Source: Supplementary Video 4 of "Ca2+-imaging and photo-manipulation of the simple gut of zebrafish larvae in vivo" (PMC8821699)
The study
The authors film the gut of living, anaesthetised zebrafish larvae, using a calcium sensor to follow gut activity and light-gated channels to stimulate small groups of gut cells.

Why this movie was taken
It is the control for a companion movie in which circular smooth muscles carry ChR2-eYFP, a cation channel opened by blue light. Here the larva is SAGFF(LF)134A; Tg(UAS: GFP) at 8 days post-fertilization, so the circular smooth muscles (which wrap around the gut) express GFP and no ChR2. The larva is embedded in agarose and the posterior gut is seen from the side, in a single greyscale transmitted-light view; GFP marks the cells and does not report activity. A small spot of blue light is applied to the gut during certain periods. Each frame was taken at 1 s exposure; the movie plays 5 times faster than real time. No clock or scale bar is visible in the frames supplied, and the head-to-tail direction is not labelled.

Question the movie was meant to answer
How does the gut, including its width, behave before, during and after blue light when the muscles carry GFP instead of ChR2?

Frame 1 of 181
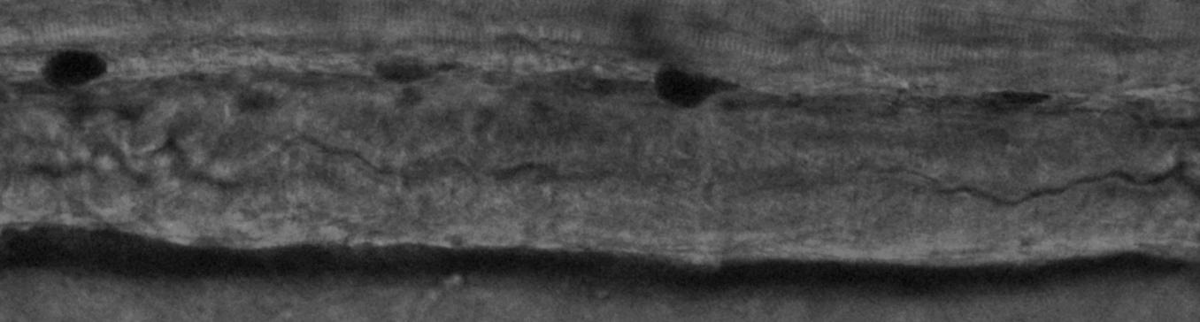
The posterior gut of this living larva is a simple tube: an absorptive epithelium around a lumen, wrapped by circular and longitudinal smooth muscle, with enteric neurons between and beside the muscle layers. The gut runs lengthwise beneath the trunk muscle, recognisable by its sarcomere striations, and dark pigment cells, probably melanophores, lie along its dorsal border. In vertebrate guts generally, depolarisation lets Ca2+ into circular muscle, myosin is activated and the ring tightens; enteric neurons and pacemaker cells coordinate these contractions into travelling waves.

ChR2 would supply that depolarisation directly under blue light. Here the circular muscle makes GFP, which absorbs blue light but passes no ion current, so any light-locked narrowing would have to come from something else, such as heating, light damage or the animal's own light sensitivity. Spontaneous gut movements should remain possible, and the control must be read against them.

For now the gut wall is smooth in outline, with no local constriction ring, and the epithelial faces lie close together, leaving the lumen as a thin, wavy line. The mucosa is more folded toward one end, probably a regional difference. The stimulating light is not evident, and one frame cannot tell whether the muscle is quiet or between contractions.

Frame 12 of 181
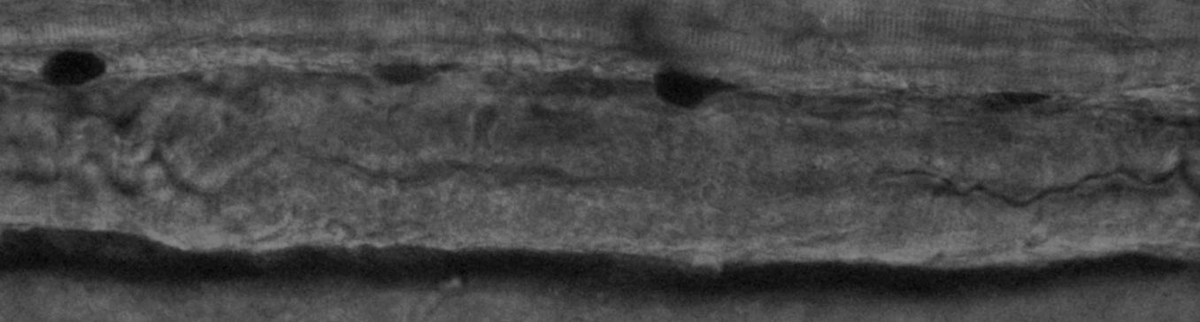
The gut is moving on its own, so its motor machinery is not silenced by the anaesthetic; other fasted, anaesthetised larvae also show propagating gut contractions (PMC11611181). At the folded end, the mucosal folds slide toward the smoother region from about frame 5, by roughly a twelfth of the gut's width, then are pulled back abruptly between frames 8 and 10. The push does not stay there: mid-gut tissue is displaced furthest near frame 9 and the next stretch only around frames 10–12, so a wave is probably travelling away from the folded end. The trunk muscle and dorsal pigment cells stay in place, so the larva is not drifting.

The ventral wall near the folds develops a sharper shoulder and bulges outward by about 2%, and the mid-gut lumen loses its wavy outline, partly perhaps because the gut tilts through focus. Longitudinal shortening, or a contraction just outside the view, could drive this wave. No constriction ring forms. With no light spot evident, this is the spontaneous background for judging any response to blue light.

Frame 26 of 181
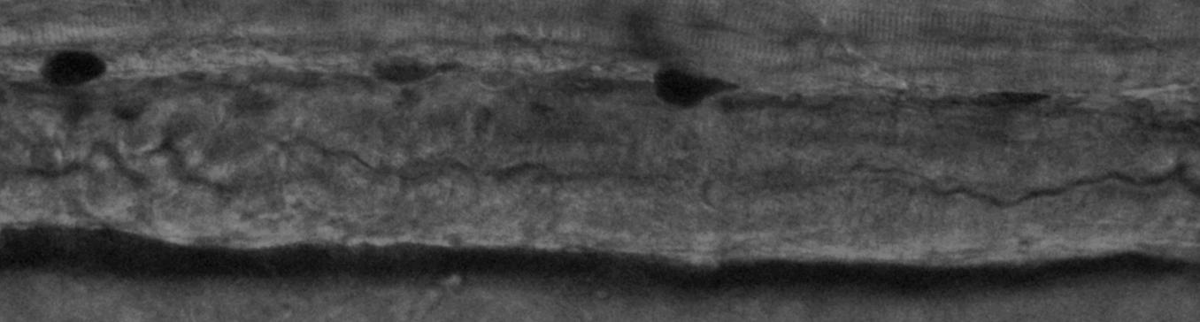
The spontaneous wave leaves the field at the smooth end while the gut behind it relaxes, fast at first and then slowly. The far segment reaches its greatest displacement around frames 14–15, some eight frames after the folded end, and springs back by about frame 16; its lumen line goes from dark and crinkled to smoother. This delay shows one movement passing along the tube, not two unrelated shifts.

Between frames 14 and 17 the ventral shoulder at the folded end flattens into a gentler slope, the mucosal folds rearrange, and the wavy lumen line beside them reappears. After that the folds only creep slightly toward the smoother region, with no second abrupt pull by frame 26. The muscle there is probably releasing its tension as cytosolic Ca2+ falls, letting the stretched wall and mucosa recoil.

The lumen's return shows that its fading was reversible, consistent with tilting or a shift through focus. The slight ventral bulge subsides, no constriction ring forms, and no stimulating spot is evident, so this still belongs to the baseline.

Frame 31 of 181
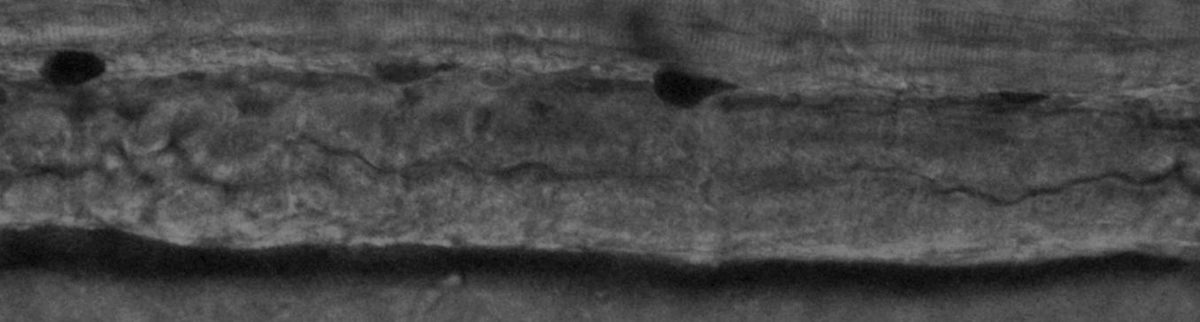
The folded end of the gut is probably beginning another spontaneous movement, while the rest stays nearly still. The mucosal folds keep creeping toward the smoother region until frame 30, then shift further in the last step. One bend of the lumen between them loses its clear arch, and neighbouring folds look rounder and more tightly packed, as if the mucosa were being pressed together along the gut. The ventral shoulder moves only slightly the same way.

Longitudinal shortening nearby, or a push from an active segment just outside the view, would explain sliding folds without a narrower tube. The epithelium and its loose support can rearrange while the outer wall barely changes. Part of the altered fold pattern may be tissue moving through focus, and a single larger step cannot yet establish a new contraction.

Farther along, the lumen remains a thin closed line, gut width is essentially unchanged and no ring forms. With no light spot evident, I still read this as baseline motility.

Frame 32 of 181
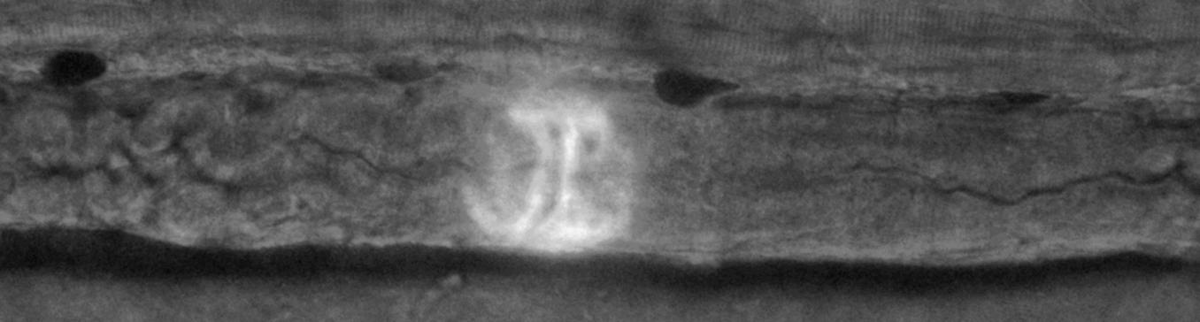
The blue light is now on, and the circular muscle in one mid-gut segment of the view reveals its GFP. Two bright bands run across the gut from dorsal to ventral wall, the orientation of fibres wrapping the tube. The wall also glows along both edges, probably because more muscle lies in the line of sight there. The separate bands suggest that some fibres carry much more GFP than their neighbours, as Gal4/UAS expression is often patchy, though focus could contribute.

This glow reports where GFP is excited, not Ca2+ or contraction. The ventral wall under the spot keeps its position, the dorsal border is not drawn inward, and no ring forms. The glow masks the lumen line there, so its local fading is not evidence of closure.

At the folded end, the mucosa rearranges slightly again, but that movement began before the light. ChR2 opens within milliseconds, but smooth muscle shortens more slowly, so one lit frame cannot exclude a delayed response.

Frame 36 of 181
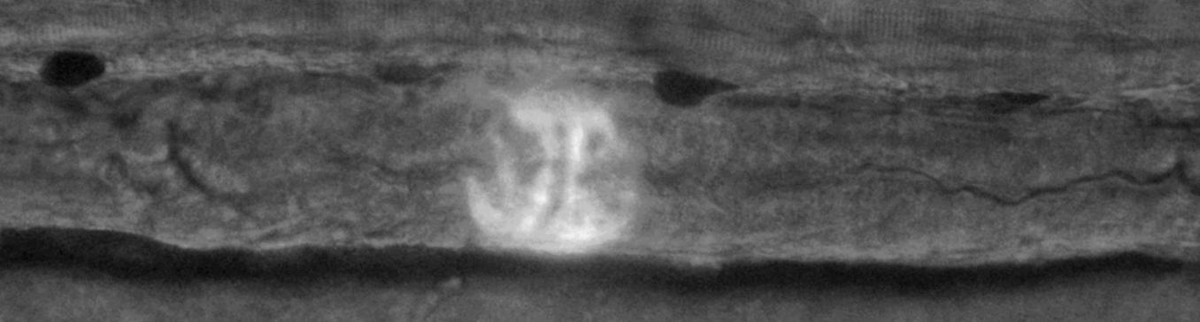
The push reaches the lit segment, which is displaced along the gut but does not constrict, perhaps four seconds into the blue light if the 1 s exposures run back to back. The GFP-positive circular fibres move together away from the folded end, by about 3% of the gut's width, and are displaced furthest at frame 36. They blur as they go, so this stretch probably tilts through focus too. The ventral wall beneath them edges very slightly outward, not inward, and no ring forms, although a slower response remains possible.

At the folded end the push is already over: the folds slide until frame 34 and are drawn back at 35–36, their rounded outlines giving way to one dark oblique cleft. Tissue just beyond the spot now moves away from the folded end as well. This sequence, folded end, then lit segment, then beyond, matches the spontaneous wave of frames 5–15 and began before the light, so ongoing motility is the likelier cause, although light could have modified it.

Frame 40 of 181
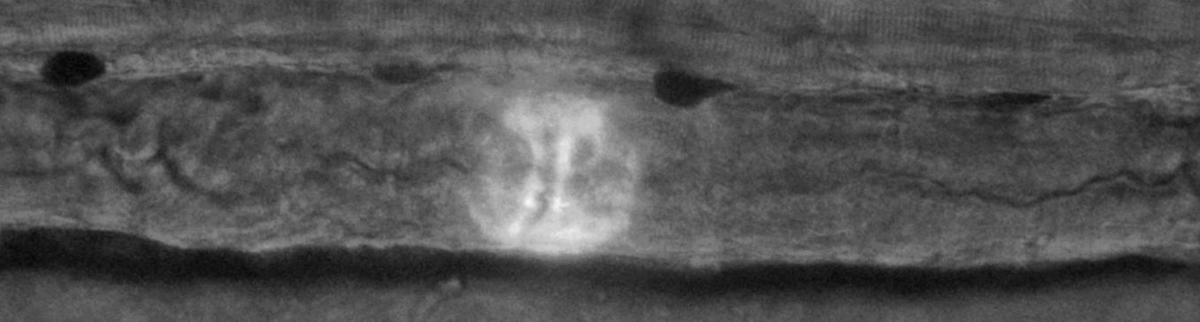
The lit segment springs back: its GFP-positive circular fibres, just carried away from the folded end, now slide toward it, mostly between frames 37 and 39, and nearly stop by frame 40. They travel about 7% of the gut's width and overshoot their starting place slightly. The main bands keep nearly the same spacing, as expected if the wall moves as a unit. A third, curved band dims as it nears the edge of the stationary light spot, so its lost brightness probably reflects weaker illumination, not a change in the muscle.

Tissue just beyond the spot follows at 38–39, while the far segment is only now reaching its own push. The movement is therefore still passing along the gut, as it did before any light. At the folded end, rounded folds regain their outlines and the lumen line toward the spot reappears, supporting frame 36's blur as tissue out of focus.

The ventral wall lies about 1% farther out, as during the first wave, and no ring forms. Recoil or longitudinal shortening could drive the return; the light's influence on it cannot be excluded.

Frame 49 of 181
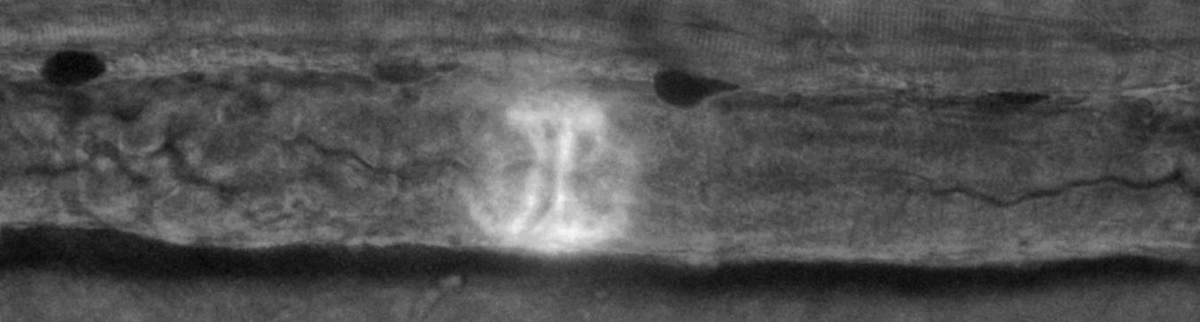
The lit segment settles and still does not contract, although the blue light has now been on for 18 frames, perhaps 17 seconds. The GFP-positive circular fibres creep only slightly back from the folded end and keep their spacing, and the ventral wall beneath them eases in from its small outward bulge to its resting place. A delayed, light-driven squeeze is therefore less likely, although the earlier slide could still have been influenced by light.

The wave is now leaving at the far end. Tissue beyond the spot moves back toward the lit segment, mostly at frames 42–44, and the far lumen's crinkles smooth out, as they did around frames 15–16 in the dark. Because the lit fibres between have already come nearly to rest, the gut is not sliding as one rigid tube; the recoil reaches each stretch in turn.

At the folded end, the wall and mucosa finish settling as muscle tension probably falls. Mostly between frames 41 and 43, the folds and the lumen line leading to the spot become clearer, largely tissue returning to focus.

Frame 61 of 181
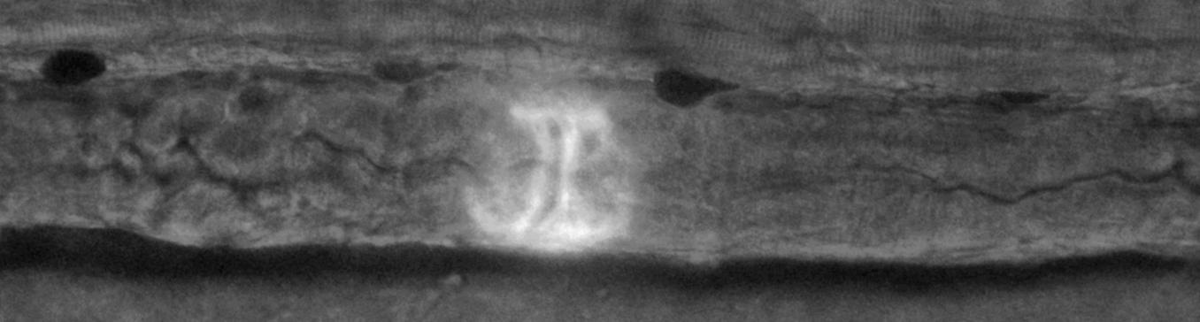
The gut rests for most of this interval, then the folded end starts to move again. Through frame 59 the mucosal folds barely shift, but by frame 61 they have slid abruptly toward the lit segment, the clefts between them have rearranged, and the ventral shoulder has moved the same way. This repeats the direction and sudden start of the movement that began at frame 31, before the light, so it is probably another spontaneous push, from longitudinal shortening nearby or an active segment beyond the view. Light could still influence its timing.

In the lit segment, the GFP-positive circular fibres sharpen and shift very slightly away from the folded end, still evenly spaced, as if passively nudged. After about 30 lit frames, the ventral wall still is not drawn inward, gut width holds and no ring forms, as expected if GFP passes no current.

The far lumen becomes traceable a little closer to the spot, probably through slow sliding or a change in focus rather than opening.

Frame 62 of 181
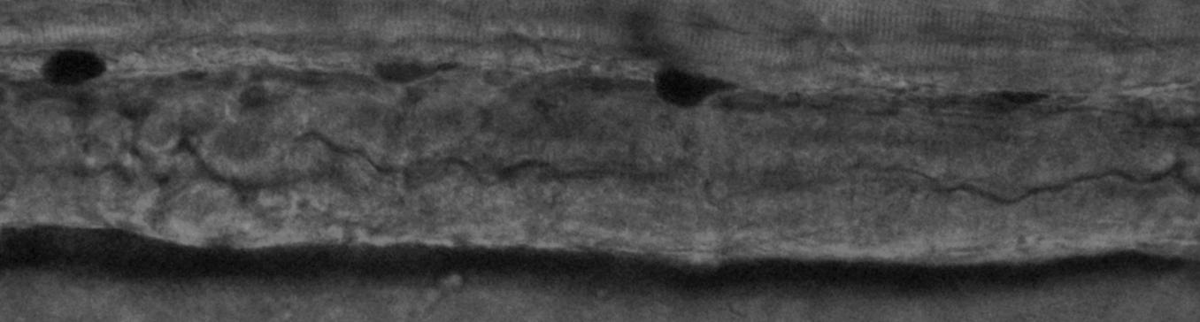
The blue light has gone off after about 30 lit frames, and the circular muscle shows no sign of release, probably because it had not contracted. GFP emission stops within nanoseconds of losing excitation, so the vanished fibre bands report the end of illumination, not lost muscle or falling Ca2+. With ChR2, channel closure would let the membrane repolarise and the muscle relax over the following seconds. Here the ventral wall and dorsal border hold their positions across the switch, and gut width is unchanged.

With the glow gone, the formerly lit epithelium shows a thin, wavy, closed lumen line joining the one from the folded end. This confirms that the glow had masked it, and shows no constriction ring or obvious local damage.

The mucosal folds and ventral shoulder stay almost where the movement at frame 61 left them. One dark frame cannot exclude a slower response to light-off.

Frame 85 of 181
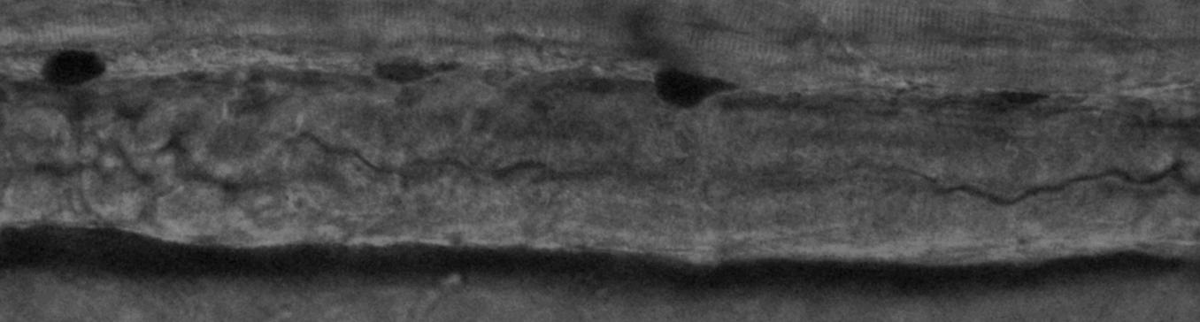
The push that began near frame 60 travels the length of the gut in darkness, which shows that the wave needs no continuing blue light. The folded end is displaced furthest at 61–62, the mid-gut around 64, the stretch beyond the formerly lit segment at 66–67 and the far end by about 70. Each part then springs back. At frame 66 the far lumen darkens, crinkles and becomes traceable closer to the middle, then smooths by 70, probably as the wave compresses or tilts the epithelium there.

At the folded end the mucosal folds slide away from the formerly lit segment until about frame 70, the ventral shoulder sharpens briefly around 66, then flattens. From about 73 the folds only drift slightly back the other way. Muscle tension is probably falling and the stretched wall recoiling, as around frames 14–17 before any light. Light-off could have influenced the timing, but is not needed for it.

The formerly lit segment's ventral wall bulges outward by about 1% as the wave passes, then returns. There is no delayed constriction ring and no sustained rebound widening after light-off.

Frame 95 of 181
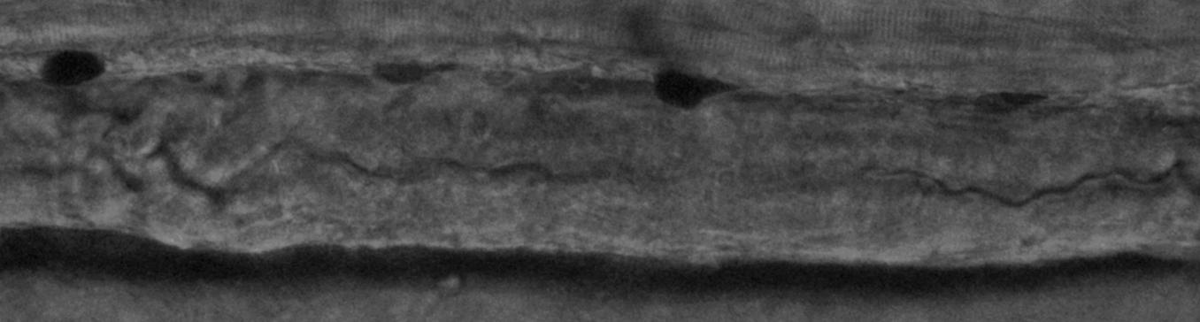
The gut launches another travelling push-and-pull in the dark, which strengthens the case that these waves are spontaneous. At the folded end the mucosal folds step toward the formerly lit segment from about frame 88, peak near 90 and are drawn back through 95, leaving the epithelial faces bordering a deeper oblique cleft and the ventral shoulder steeper beside a slight outward bulge. The stretch beyond the formerly lit segment is displaced furthest around 94 and the far lumen becomes wavier, so the wave again moves away from the folded end.

Earlier pushes began near frames 5, 31 and 60, so the spacing is 26–29 frames. The second began one frame before light-on and the third two frames before light-off, while the first and this one had no such neighbour; the light switches therefore did not start them. A slow enteric or pacemaker rhythm is a plausible driver, though four episodes cannot establish it. Longitudinal pull with weak circular squeezing would fit.

The formerly lit segment widens by about 1% and forms no ring.

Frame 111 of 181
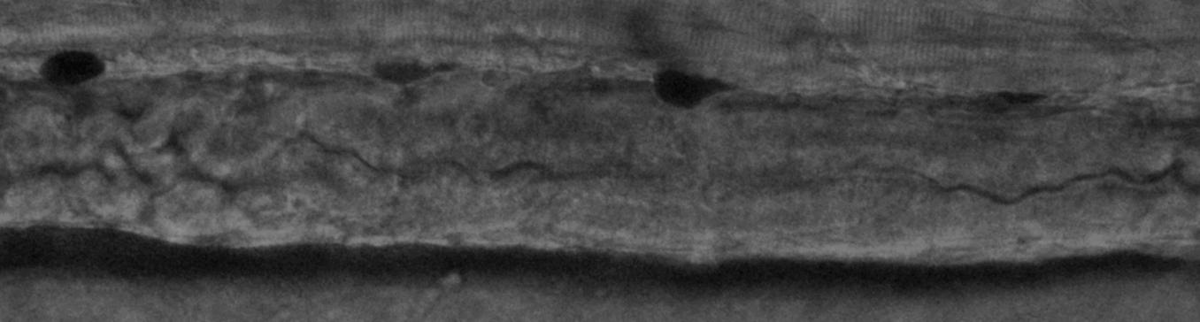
The folded end of the gut relaxes again after the push-and-pull cycle, still in the dark. Most of the release comes early: by frame 98 the ventral shoulder has begun to flatten and its slight bulge is lost, and by about frame 103 the wall is a gentle slope. The mucosal folds then creep only slightly toward the formerly lit segment, while the deep oblique cleft becomes shallower and rounded folds gain clearer outlines on its ventral side. This quick-then-slow course matches frames 14–26 and 62–85, probably muscle tension falling and the stretched wall recoiling, though some of the sharper outlines may be tissue returning to focus.

Next to the formerly lit segment, the lumen line regains a distinct arch. The far lumen loses its fine crinkles and shifts slightly toward the middle, as after the earlier slide, suggesting that lengthwise compression there is being released.

Gut width holds, and no ring forms nearly 50 frames after light-off, so a delayed light-driven constriction is now very unlikely.

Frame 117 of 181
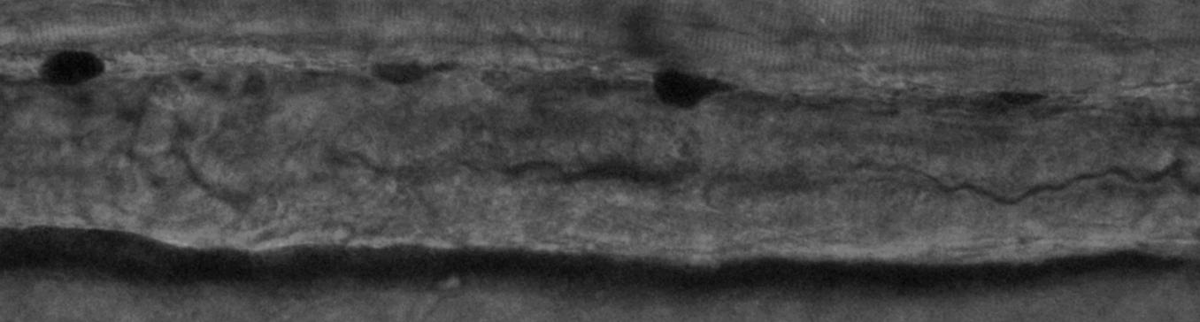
The folded end of the gut starts a fifth wave, more than 50 frames after the light went off, so a roughly 25–29-frame spontaneous rhythm becomes more convincing. The mucosal folds are nearly still until frame 112, slide toward the formerly lit segment at 113–115, by about a tenth of the gut's width, and by 117 are already edging back. The rounded folds lose their separate outlines, leaving one steep oblique cleft, and the ventral shoulder steepens. This resembles frames 31–36, so longitudinal shortening, perhaps paced by enteric neurons or pacemaker cells, remains a plausible driver, with tissue tilting through focus adding to the lost detail.

The push passes into the mid-gut as the folded end reverses: the lumen's arch flattens there at 115–117, and a stretch beyond it becomes darker, thicker and traceable from about frame 115. The epithelium there has probably slid or tilted, though a slight parting of its faces is possible. The far lumen has so far shifted only slightly. The outer wall keeps its width to within about 2% and no constriction ring forms.

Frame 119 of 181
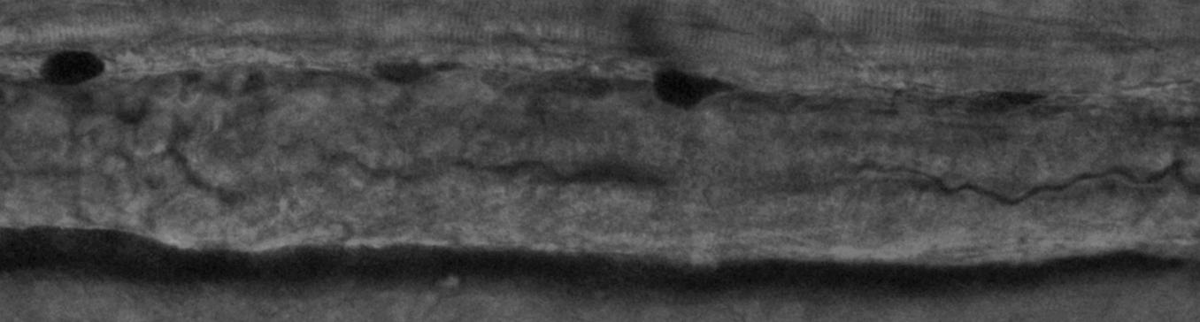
The pull phase spreads into the mid-gut: mucosa that was driven toward the formerly lit segment is drawn back toward the folded end there, while at the folded end, which turned first, the return is already slowing. The oblique cleft retreats and rounded folds regain their outlines beside it. The dark lumen stretch in the mid-gut follows in the same direction without becoming wider, so it is probably sliding or tilting tissue rather than an opening lumen. The stretch beyond is still near its greatest displacement away from the folded end and the far lumen hardly moves, as expected if the wave has yet to reach it.

The lit segment was drawn back in the same way at frames 37–39, about six frames after its push began; the mid-gut turns here after about five. Repeating that sequence with no GFP-bearing bands glowing suggests that the earlier slide did not need blue light. Recoil of stretched wall, or longitudinal shortening toward the folded end, could drive it.

The ventral shoulder stays steep, so muscle tension there may not yet have fallen. No ring forms.

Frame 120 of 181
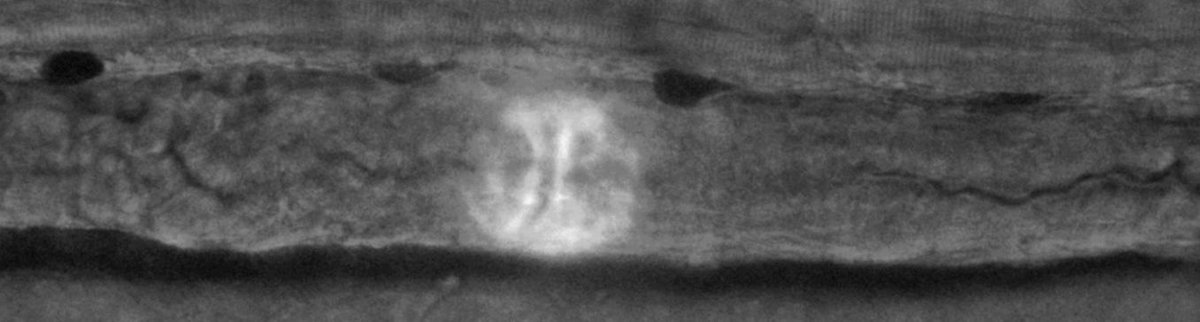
The blue light is on again after about 58 dark frames, and the circular muscle beneath it shows no immediate squeeze. GFP-positive fibres reappear as two main bands crossing the gut, close together at mid-height and splayed toward the dorsal and ventral walls. Their renewed glow means the first exposure neither destroyed these fibres nor bleached away their GFP, so a lack of response would not reflect lost tissue. The ventral wall and dorsal border stay in place and no ring forms, though one lit frame is too short to judge slow smooth muscle.

The glow masks the dark mid-gut lumen, so its disappearance is not evidence of closure or opening. At the folded end, the oblique cleft and steep ventral shoulder are almost unchanged, and the far lumen is still.

This light arrives during the pull phase, whereas the first came early in a push. That gives the control a second test at a different point in the gut's own cycle.

